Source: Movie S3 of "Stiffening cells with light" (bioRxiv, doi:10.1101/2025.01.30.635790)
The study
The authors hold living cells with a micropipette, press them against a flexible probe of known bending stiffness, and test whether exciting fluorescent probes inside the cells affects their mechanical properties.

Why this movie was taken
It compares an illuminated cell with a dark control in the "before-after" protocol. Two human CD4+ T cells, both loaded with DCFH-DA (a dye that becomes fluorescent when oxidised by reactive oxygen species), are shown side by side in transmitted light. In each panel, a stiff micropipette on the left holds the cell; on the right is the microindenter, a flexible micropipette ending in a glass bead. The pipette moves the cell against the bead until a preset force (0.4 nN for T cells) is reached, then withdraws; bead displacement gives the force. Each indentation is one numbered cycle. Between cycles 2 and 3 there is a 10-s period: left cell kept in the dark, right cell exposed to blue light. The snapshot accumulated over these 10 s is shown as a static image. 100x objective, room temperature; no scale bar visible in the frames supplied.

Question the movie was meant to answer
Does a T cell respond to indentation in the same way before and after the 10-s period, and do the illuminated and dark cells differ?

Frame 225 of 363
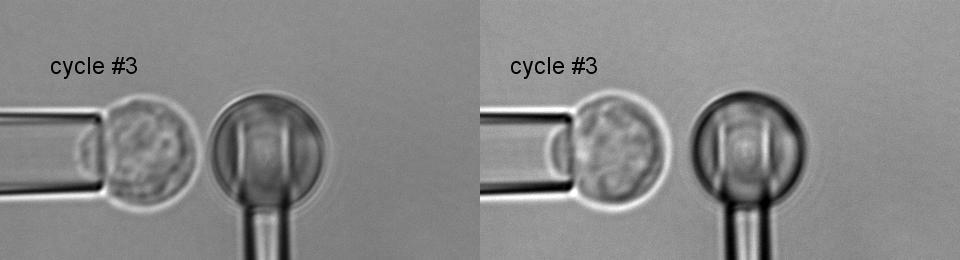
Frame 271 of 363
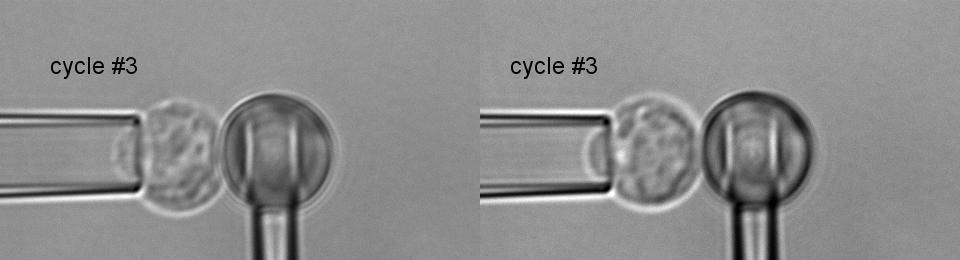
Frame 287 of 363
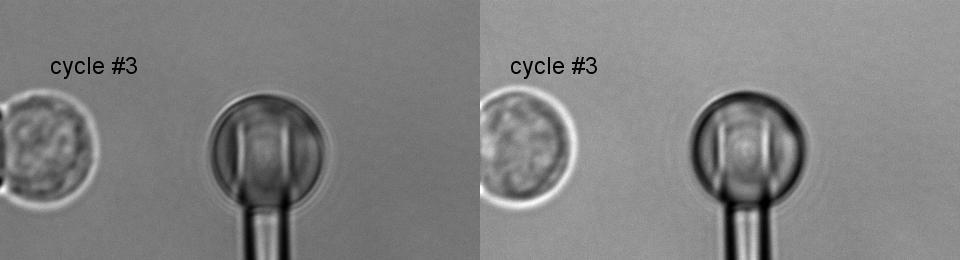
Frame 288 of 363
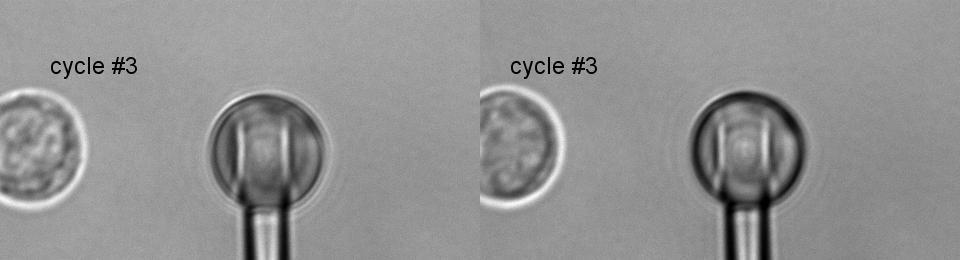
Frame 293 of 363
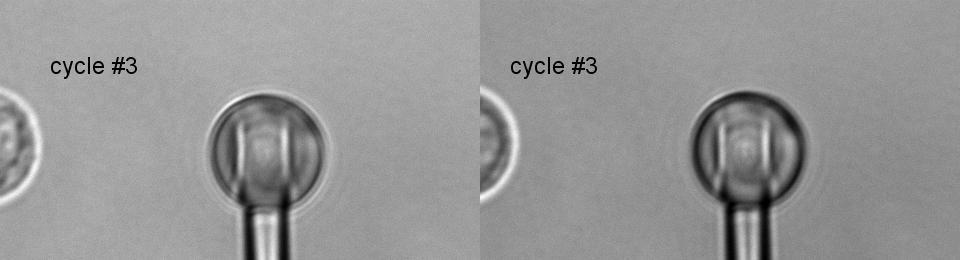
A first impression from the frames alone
Blue light on a dye-loaded T cell is followed by a several-fold rise in indentation stiffness. From my notes, the share of pipette advance passed to the probe rises from 0.50 and 0.46 before light to 0.73 and 0.76 after, while the dark cell stays at 0.40-0.45. At similar peak probe bending, indentation falls to about a third, roughly a fivefold stiffening in a simple spherical-contact estimate. The same probe serves before and after, so the direction does not depend on its calibration. This suggests that the ROS reporter, once excited, may change the cell it reports on. Whether excited dye, blue light alone or heating is responsible cannot be told from this pair.

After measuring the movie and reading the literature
Blue light stiffens a dye-loaded T cell
One T cell carrying an oxidation-sensing dye became about five times harder to dent after ten seconds of blue light, while its one unlit partner did not stiffen; this is the main result the paper itself reports.

When a soft cell is pushed against a flexible probe, the cell dents and the probe bends little; with a stiff cell most of the motion passes to the probe. In the one illuminated T cell the share passed on goes from 0.51 and 0.48 before blue light to 0.74 and 0.77 after, while the one dark cell holds at 0.43-0.46. At nearly the same peak load the illuminated cell dents 14.1 and 13.4 px before, 4.7 and 4.1 px after. A Hertz-type fit gives about a 5.5-fold rise in light and none (0.98) in the dark. The first reader's numbers are right. Repeated frames are only the static snapshots; drift is small and removed per cycle. Compliance at the pipette mouth was not separated from that of the cell.

The other movies agree in part. In Movie S4, a PLB cell with the same dye and blue light stiffens about 8-fold. In the dark control, Movie S8, cycles 2-4 are flat. Movie S9, an endothelial cell with a photosensitiser and UV, rises about 1.6-fold, but it was already rising by as much before the light, so it does not count as a clear repeat. Movie S5 is too coarsely sampled.

One pair of cells cannot separate dye, light and heat, as the first reader said; the paper largely does. Dye-loaded T cells rise 9.9-fold with blue light and 1.06-fold without (Fig. 5A). Dye-free T cells after the same flash behave as dark cells (Fig. 4E). Hydrogen peroxide alone stiffens T cells 5.4-fold (Fig. 7A). Excited dye is therefore needed. Oxidants as the causal step remain an inference: an antifade did not protect, and macrophages under weaker light stiffened only modestly; the oxidation signal falls while stiffness still rises (Fig. 6C). Actin independence was shown in endothelial cells, not T cells.

This is the headline result of the paper, Stiffening cells with light, and Movie S3 is cited as its illustration. Nothing new is left in the finding. The nearest other print opened is ROS-linked light stiffening of fibronectin (PMC7360794) and chemical oxidative stiffening of cancer cells (PMC12342840).

One leftover: on its last withdrawal the illuminated cell pulls the bead to -44 px across a visible gap before release. A keyword search of the paper found no mention. It is one event, absent in cycle 3 of the same cell and not matched by increased sticking in S4, so chance adhesion is the safer reading.

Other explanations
1) Blue light alone: about 0.03. Against: dye-free T cells + blue equal dark after one 10-s flash (Fig. 4E). For: repeated flashes add about 5.9% per cycle (Fig. 4D), far too small. 2) Stiffening by repeated indentation: about 0.02 as main cause. For: paper finds 26-45% from cycle 1 to 2 in DCFH-DA T cells. Against: no rise after a 10-s rest; dark cell flat here, and the light cell's cycle 2 is slightly below cycle 1. 3) Heating: about 0.05. Dye-free cells take the same lamp without effect; heat absorbed by the dye itself is not excluded in the passages read. H2O2 stiffening shows heat is not needed. 4) Active actomyosin response: about 0.03. Stiffening persists with CytoD + LatA in BAECs (Fig. 5C); not tested in T cells. 5) Tracking, focus, drift or probe artefact: about 0.02; same probe, similar peak load, dark panel flat. 6) Changed holding at the pipette mouth: about 0.05 as partial contributor; the fit lumps cell and holding compliance, and I ran no test that separates them.

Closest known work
Source preprint 10.1101/2025.01.30.635790 (opened): same cells, dye, light, protocol, effect and interpretation; nothing is left as new except this one cell's fold value, which lies within the plotted spread. Next nearest opened: PMC7360794, visible light, enhanced by fluorophore labels and linked to ROS, stiffens fibronectin layers; matrix protein, not a cell. PMC12342840 (opened): oxidative stress (ATO/vitamin C, H2O2, rotenone) stiffens cancer-cell cortex by AFM, about 1.7-fold in HCT 116; chemical, 24-72 h for ATO/D-VC, linked to F-actin. Not opened, search result only: PMC4746699 (profile microindentation method); PMC8718804 (blue-light phototoxicity read as motility).

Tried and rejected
Narrow bead search window clipped at -40 px in cycle 4; retracked with a wider one. First pipette template failed in S4 cycle 4 and S9; templates reset per cycle. S8 cycle 1 fit discarded (negative indentation, jump at frame 49). S4 cycle 3 kept with a caution. S5 viewed, not fitted. S9 first counted as a weak repeat, now ambiguous because its pre-light rise is as large. Stickiness as a general after-light effect rejected: not raised in S4, absent in cycle 3 here.

